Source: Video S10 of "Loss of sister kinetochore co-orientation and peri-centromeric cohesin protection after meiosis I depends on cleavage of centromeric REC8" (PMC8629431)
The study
The authors transfer spindles with their chromosomes between mouse oocytes at different meiotic stages, and use engineered protease cutting sites, to ask what controls kinetochore attachment and the cohesin holding sister chromatids together near centromeres. SGOL2 is known to protect this cohesin from the enzyme Separase during meiosis I.

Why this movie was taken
It tests SGOL2 at metaphase II, when chromosomes are normally dyads (two sister chromatids joined near their centromeres). Oocytes lacking their own SGOL2, Sgol2 (-/-), were given SGOL2-TEV706 from the germinal vesicle stage: eGFP-tagged SGOL2 with three TEV protease sites. At meiosis II they then expressed catalytically dead TEV, TEVC151A (left panel, control), or active TEV (right panel). Magenta: H2B-mCherry, chromosomes. Green: SGOL2-TEV706. Live confocal imaging; the general methods give 26 sections 2 µm apart, every 15 min. No clock or scale bar is visible in the frames supplied.

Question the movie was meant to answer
Does cutting SGOL2 during meiosis II affect the SGOL2 signal, or the arrangement and pairing of the chromosomes, compared with the control?

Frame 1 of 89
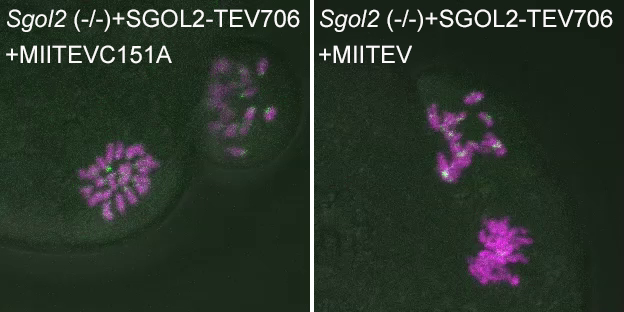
Each oocyte has completed meiosis I, which separates homologous chromosomes, and is now in meiosis II, when mouse eggs normally arrest at metaphase with dyads on a bipolar spindle. Cohesin near the centromeres holds each dyad's sisters together against microtubule pull until Separase cleaves it at anaphase II. SGOL2, known to shield this cohesin during meiosis I, is the protein under test. The only known source of SGOL2 here is the cleavable eGFP-tagged version, so active TEV asks whether dyads still need it after meiosis I, while catalytically dead TEV controls for expressing the protease.

In the control, H2B-mCherry shows short chromosomes arranged in a rosette, as expected of a metaphase II plate seen from a pole, beside a polar body with scattered chromosomes. The rosette holds roughly twenty bodies, which fits 20 dyads better than 40 separate sisters, though some overlap. SGOL2 forms one strong focus near its centre, a few weaker ones and a faint haze along the chromosomes.

With active TEV, there are also two sets. The dense, brighter one is probably the egg's plate, tilted or side-on. Apart from one pale spot it carries almost no SGOL2: its average signal above the surrounding cytoplasm is about a seventh of the control plate's. The looser set, with clear SGOL2 foci, is probably in the polar body. Protease confined to the egg could explain that contrast, so cleavage had probably begun before filming. Sister pairing cannot yet be judged in the crowded set.

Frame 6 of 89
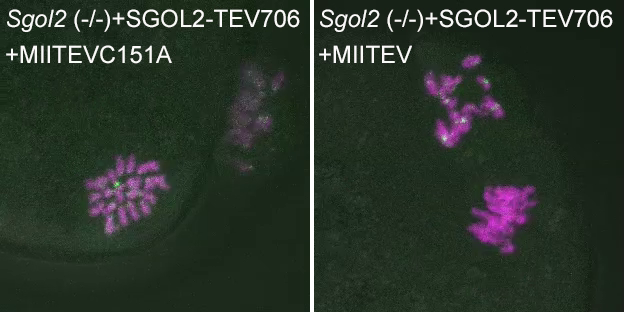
Both eggs stay arrested in meiosis II: neither chromosome set splits into two separating groups, as Separase activation would produce at anaphase. The movie holds each recorded image for five frames, so this is probably a single step of about 15 min.

In the control, the chromosomes keep their open rosette with small shifts in position, and one strong SGOL2 focus persists near its centre. The polar body chromosomes look dimmer and more blurred, probably because they have left the focal plane, though the polar body may also be deteriorating.

With active TEV, the dense plate changes outline but remains one compact mass, so its chromosomes are probably being jostled on a living spindle without scattering. The pale SGOL2 spot at its centre is no longer distinct, while the looser set keeps its foci and almost exactly its arrangement, supporting its identity as an inactive polar body. That fits cleavage in the egg, but one weak spot could simply have moved out of view. Sister pairing remains unresolved in the crowded plate.

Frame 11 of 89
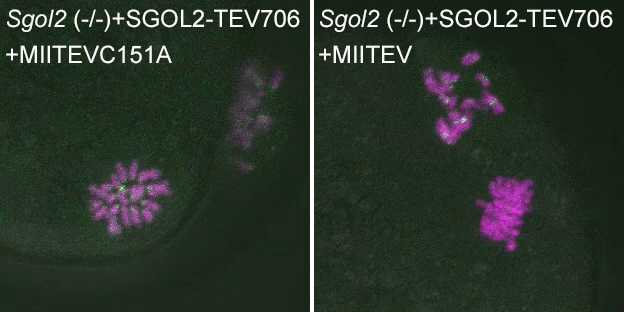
Both eggs hold their metaphase II arrest. With active TEV, the plate has tightened into a more even block with no distinct SGOL2 foci, although one chromosome still juts from its side and another lies at its end. Microtubule forces are probably re-aligning the chromosomes, though slight rotation of the spindle could also change the outline. If dyads had lost their cohesion throughout, their sisters should have been pulled apart and scattered, so this compact plate suggests that most remain joined.

The polar body beside it keeps SGOL2 on its chromosomes, so bleaching alone is unlikely to explain the plate's lack of signal. If TEV has cut SGOL2, cohesin has so far survived without it. That would be expected while Separase is held inactive during arrest, when a protector has little to oppose.

The control rosette has a clearer central gap and retains its SGOL2 focus. Its polar body set is little changed, which weakens the earlier suggestion of deterioration.

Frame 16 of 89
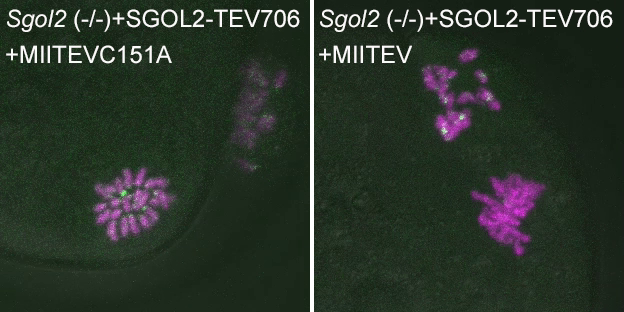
With active TEV, the metaphase II plate has loosened at its edges, but its chromosomes still form one mass and have not divided into two anaphase groups. Several arms now project separately, including a longer one on the side where one already jutted out. Mouse chromosomes carry their centromeres at one end, so arms can probably splay while centromeres remain held on the spindle. A turn of the spindle could also expose more arms, so this is not evidence of sister separation. The plate's tightening in the last note did not last, and was probably part of this fluctuation.

SGOL2 remains indistinct on this plate but clear in the polar body, still consistent with cleavage confined to the egg.

The control rosette has shifted slightly and keeps its SGOL2 focus, with fainter spots toward its centre, where the centromeric ends would be expected. Both eggs therefore remain arrested, with no visible loss of sister cohesion after SGOL2 cleavage so far.

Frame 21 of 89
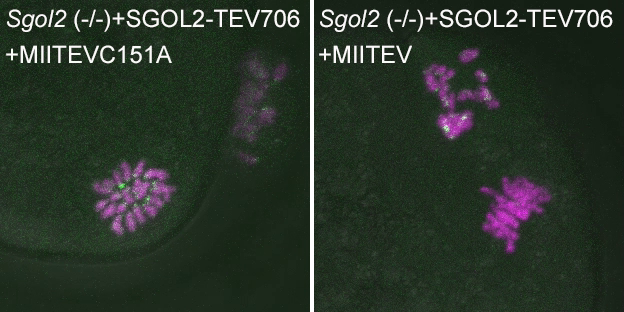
The SGOL2-depleted plate remains a single metaphase II mass under active TEV, so cohesin is probably still holding most dyads together. The plate has shifted and become narrower in its lower half, where chromosomes now lie side by side across it. The long arm still projects and a short one shows on the opposite face, but neither has detached. Spindle forces are probably nudging the chromosomes over this single step of about 15 min, though a small rotation would look similar.

SGOL2 stays barely detectable on this plate while polar body chromosomes keep their foci. The control rosette has turned slightly and keeps its bright SGOL2 focus, with several weaker spots around its inner ends. That retention in the egg itself strengthens the case that active TEV removed the signal, although one egg per condition limits this.

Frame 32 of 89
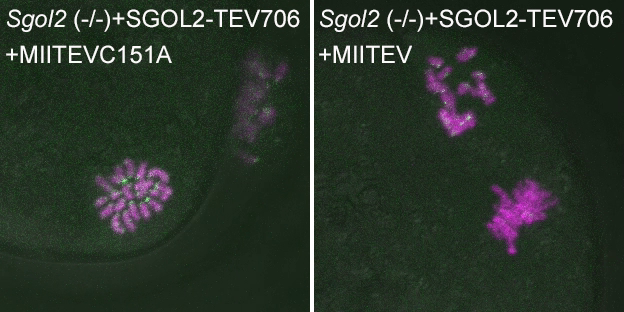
The egg expressing active TEV keeps its metaphase II plate together while individual arms move. On the face opposite the long arm, chromosome ends splayed outward and then drew back toward the mass. That reversal suits arms flexing or the spindle turning; sisters freed from cohesin should be pulled apart without returning. The long arm persists, and the chromosome at the plate's end stays attached. Cohesion has therefore probably survived, although individual pairs cannot be resolved.

One faint SGOL2 spot now stands out near the middle of this plate in both recorded images, so a little residual protein, at one centromere or several overlapping ones, is likelier than noise. The rest of the plate shows almost none, whereas the polar body keeps ten or more foci as its chromosomes shift slightly.

The control egg retains several SGOL2 foci around the inner chromosome ends of its rosette, as expected for centromeric protein left uncut, and some have brightened since the start. Its pole-on view exposes these ends better than the crowded side-on plate, so orientation may exaggerate the contrast, but cleavage remains the likeliest main cause.

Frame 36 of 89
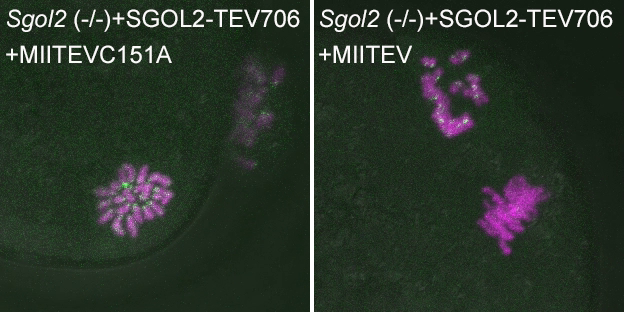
The metaphase II plate under active TEV keeps its chromosomes together through another small rearrangement, so arrest and most sister cohesion probably persist with SGOL2 nearly gone. The plate's upper part has become smoother and its lower part broader, while the long arm and the end chromosome stay attached. The plate and polar body have moved slightly in the same direction, so some of this shift is probably whole-egg drift rather than spindle force.

The single faint SGOL2 spot stays near the plate's middle, and the plate still shows no set of foci such as its many centromeres would give if the protein were intact. The polar body chromosomes have drawn into a more continuous chain with distinct SGOL2 foci, some lying close together, showing that tagged protein is still readily detected in this preparation.

In the control, the rosette has rearranged slightly around its one strong focus, while several other foci look weaker. With TEV inactive, changes in focal depth probably explain that dimming better than SGOL2 loss, so single weak spots remain poor measures of cleavage.

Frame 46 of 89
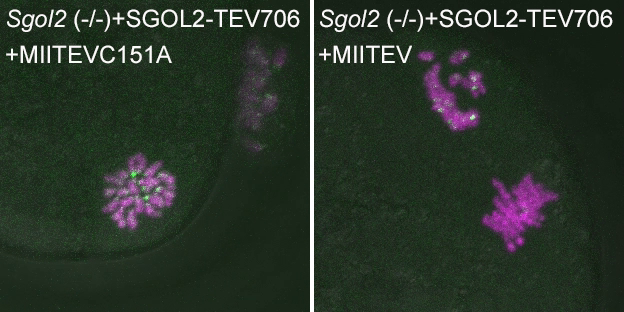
The egg with active TEV still holds its chromosomes in one metaphase II mass, so cohesin probably keeps joining most sisters while SGOL2 is depleted. The plate's edge has become more ragged: the long arm stands out further and new pointed tips project from the opposite side. The end chromosome now shows two small knobs side by side. These could be a dyad's two sister arms, since arm cohesin is normally lost at meiosis I, or two neighbouring chromosomes. Neither knob moves away, so this is not clear sister separation. A faint pale patch stays near the plate's middle, so a little residual SGOL2 is possible, but it is far weaker than the polar body foci.

In the control, the rosette drifts slightly with its egg and SGOL2 foci at its inner chromosome ends are brighter again. This recovery supports focal depth as the cause of the earlier dimming, and shows uncut SGOL2 persisting at probable centromeres.

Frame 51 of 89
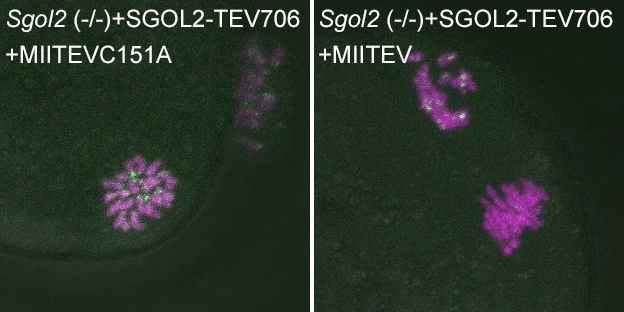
The metaphase II plate under active TEV rearranges in what is probably one 15-minute step, yet remains a single mass, so most sisters are probably still joined. The pointed tips opposite the long arm have drawn in, and several finger-like arms now lie nearly parallel on the polar-body-facing side alongside the long arm. Spindle forces could be combing these arms into line, or the plate may have turned to show them better. The two knobs on the end chromosome have drawn together instead of separating, which argues against those ends being sisters already pulled apart.

The pale SGOL2 spot in the middle of this plate is slightly fainter but still in the same place, as a trace of residual protein would be and random noise would not. The polar body chromosomes shift slightly but keep clear SGOL2 foci, so tagged protein remains detectable nearby.

The control rosette changes little and retains SGOL2 near its inner chromosome ends, with some foci slightly dimmer, within the earlier fluctuation.

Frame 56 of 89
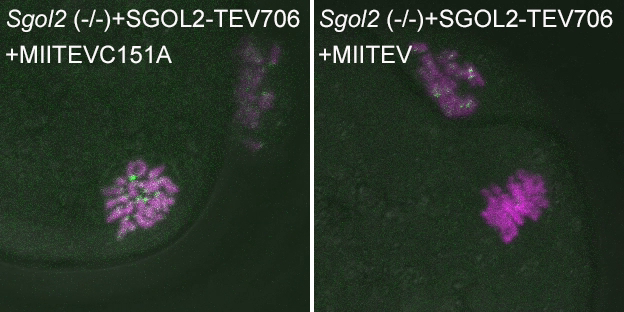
The egg expressing active TEV keeps its metaphase II plate whole as its projecting arms shorten or swing out of view. The long arm and its parallel neighbours are now reduced to blunt ends, and the end chromosome has merged into a broad tip. A notch divides the arms on the polar-body-facing side, but the plate's dense middle remains continuous, so this is not anaphase. Splayed arms again return to the mass, consistent with retained cohesion at centromeres, though sister pairs stay unresolved. The plate and polar body also shift together, and the polar body's chromosomes look softer, so a roll of the egg probably contributes.

A boundary now visible between egg and polar body supports their being separate cells. SGOL2 foci persist in the polar body but not distinctly on the plate.

In the control, one outer chromosome shows a clearer loop with a strong SGOL2 focus at its inner end. This could be a dyad with bowed sister arms joined near their centromeres, although overlapping neighbours could look similar.

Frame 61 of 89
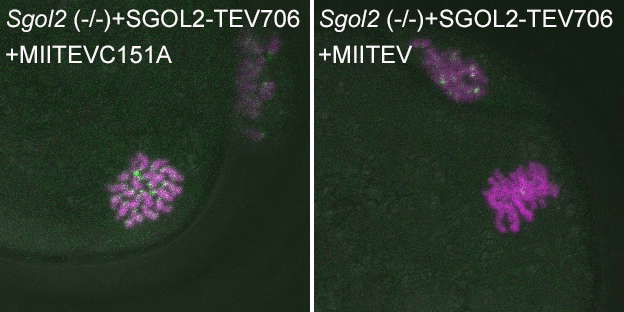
The SGOL2-depleted plate remains arrested as one metaphase II mass, and its spread arms now give a better hint about sister pairing. At one end, two arms bow apart around a gap but meet where they join the plate, with another long arm beside them. This is how a dyad would look if cohesin still held its sisters near their centromeres while their arms were free, although two neighbouring chromosomes could look alike. The plate has probably turned to expose these arms, since its whole outline changed and no chromosome detached.

The pale spot near the plate's middle is clearer again. Its return in one place adds to the case for trace residual SGOL2, though it stays weaker than the control's main foci. The polar body chromosomes have closed into a softer, rounder clump but keep SGOL2 foci; they may be compacting or tilting out of focus.

The control rosette has more evenly spaced chromosomes and keeps its strong SGOL2 focus and weaker inner ones. Its earlier loop is no longer distinct, so that chromosome's identity as a dyad remains unconfirmed.

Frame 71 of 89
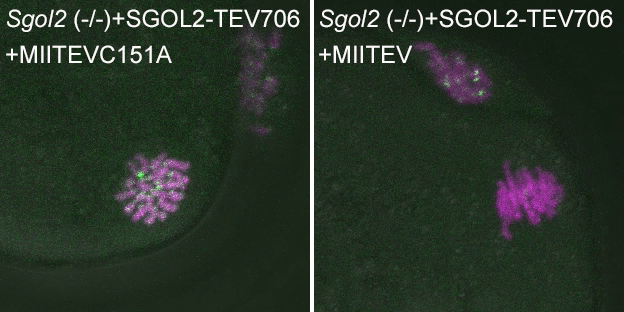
The metaphase II plate under active TEV is still arrested as one mass, so cohesin probably holds most sisters together with SGOL2 nearly gone. Its arms first lined up side by side across the plate, then drew into a blockier mass, with one long arm jutting from each face at the same end. Spindle forces probably stretch and swing these arms, and some rotation is likely because the whole outline changed. Two sisters being pulled toward opposite poles could also produce opposed projections, but both stay attached. With no centromere marker, whether the tips are centromeres or free arm ends cannot be told. The bowed pair of arms suggested earlier as a dyad is no longer distinct, so that hint remains unconfirmed.

The plate has only a trace of pale signal near its middle, whereas the polar body's SGOL2 foci are now sharper, showing that tagged protein persists where the protease is probably absent.

The control rosette shifts slightly while keeping its strong SGOL2 focus and weaker inner ones.

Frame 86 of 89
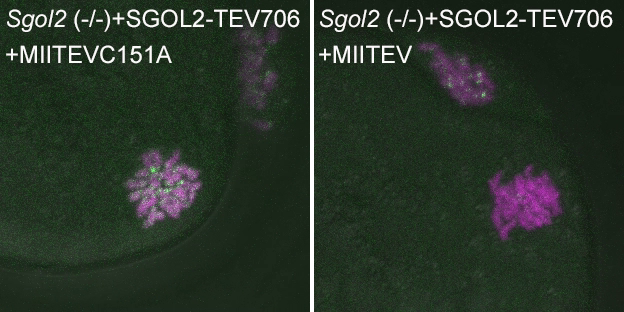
After what is probably about four hours of filming at the general 15-min interval, both eggs remain arrested at metaphase II, and cohesin has probably kept most sisters joined despite SGOL2 cleavage. With active TEV, arms lie nearly parallel across the plate, then give way to a rounder, ragged mass with short projections at its corners. Spindle movement or a tilt of the plate could explain this; no chromosome detaches and no anaphase groups form. Only a faint speck remains near its middle, probably residual SGOL2, while polar body foci dim and partly recover, as focal shifts would produce.

The control rosette crowds on one side but keeps about the same distance from the nearby cortex, so its shift is mostly drift of the egg. SGOL2 persists along its inner chromosome ends, and its average signal on these chromosomes is now roughly 1.7 times that at the start. SGOL2 is therefore probably still loading where TEV is dead, in line with its known build-up as oocytes enter metaphase II [PMC12436617], although tilt or depth could add to the rise.

Intact SGOL2 thus appears dispensable for holding the plate together during arrest. Individual dyads remain unresolved in the TEV egg, and without Separase activation this movie cannot test protection at anaphase II.

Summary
In meiosis II, mouse eggs wait at metaphase with dyads on a bipolar spindle. Microtubules pull sister centromeres toward opposite poles, and cohesin resists until Separase cuts it. SGOL2 shields this cohesin during meiosis I; here it was tested afterwards. No clock is shown. The movie holds 18 recorded images for about five frames each, so at the general 15-min interval filming probably lasted about four hours.

The control rosette kept SGOL2 at its probable centromeric ends, with one strong focus throughout. Other foci brightened over about the first 75 min (to frame 26), and average SGOL2 on its chromosomes rose roughly 1.7-fold by frame 86. With active TEV, the plate had almost no SGOL2 from the start except one faint central spot that came and went, while the adjacent polar body kept clear foci. Over the first hour (to frame 21), plate arms splayed and partly drew back. Rearrangement continued past two and three-quarter hours (frame 56) to the end, when the plate was rounder and more ragged. No chromosome detached and neither egg entered anaphase, so cohesin probably kept holding most sisters together.

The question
Partly answered. Cutting SGOL2 probably removed its tagged signal: average SGOL2 on the TEV plate was about a seventh of the control's in frame 1 and a much smaller fraction by frame 86. The signal was already low in frame 1, so the movie shows a difference more than a loss, and different plate orientations may exaggerate it. Losing eGFP does not by itself prove that the other fragment is inactive. However, in the study's companion movie (Video S9), cutting the same protein during meiosis I left chromosomes scattered along the spindle in meiosis II while its dead-TEV control kept one plate, so the cut probably does disable it.

The TEV plate stayed in one mass with near-constant total H2B through frame 86, with no such scattering, so SGOL2 seems dispensable for metaphase II alignment. That fits other oocytes: Separase is what must be kept off at metaphase II, and pericentromeric cohesin is cleaved if its inhibition is removed [PMC12436617]. Pairing is only inferred, because individual dyads are unresolved. One egg per condition is shown, and without anaphase, protection against Separase was not tested.

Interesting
1. Polar body chromosomes beside the TEV egg drew from a loose set (frame 16) into a chain (frames 36-51), then looked like a rounded clump (frames 56-86), but kept SGOL2. The last change came in one step, with dimmer H2B and a newly visible cell boundary, so a roll of the egg is the likelier cause. Compaction or early degeneration remains possible. Tubulin, lamin and cell-death markers would help.

2. One control SGOL2 focus was the brightest, or nearly so, in every recorded image (frames 1-86), while others brightened around it. It may mark a centromere that recruits more SGOL2, overlapping centromeres, or an aggregate. It changed position only gradually, so it is probably the same structure throughout. Centromere labelling and three-dimensional quantification could decide.

3. Arms on the TEV plate repeatedly extended and withdrew, and its outline looked less orderly than the control's. Losing SGOL2 might weaken kinetochore attachment or error correction without releasing cohesin. My confidence is low because the control is viewed pole-on. Kinetochore tracking, cold-stable microtubule assays and matched views across many eggs would test this.

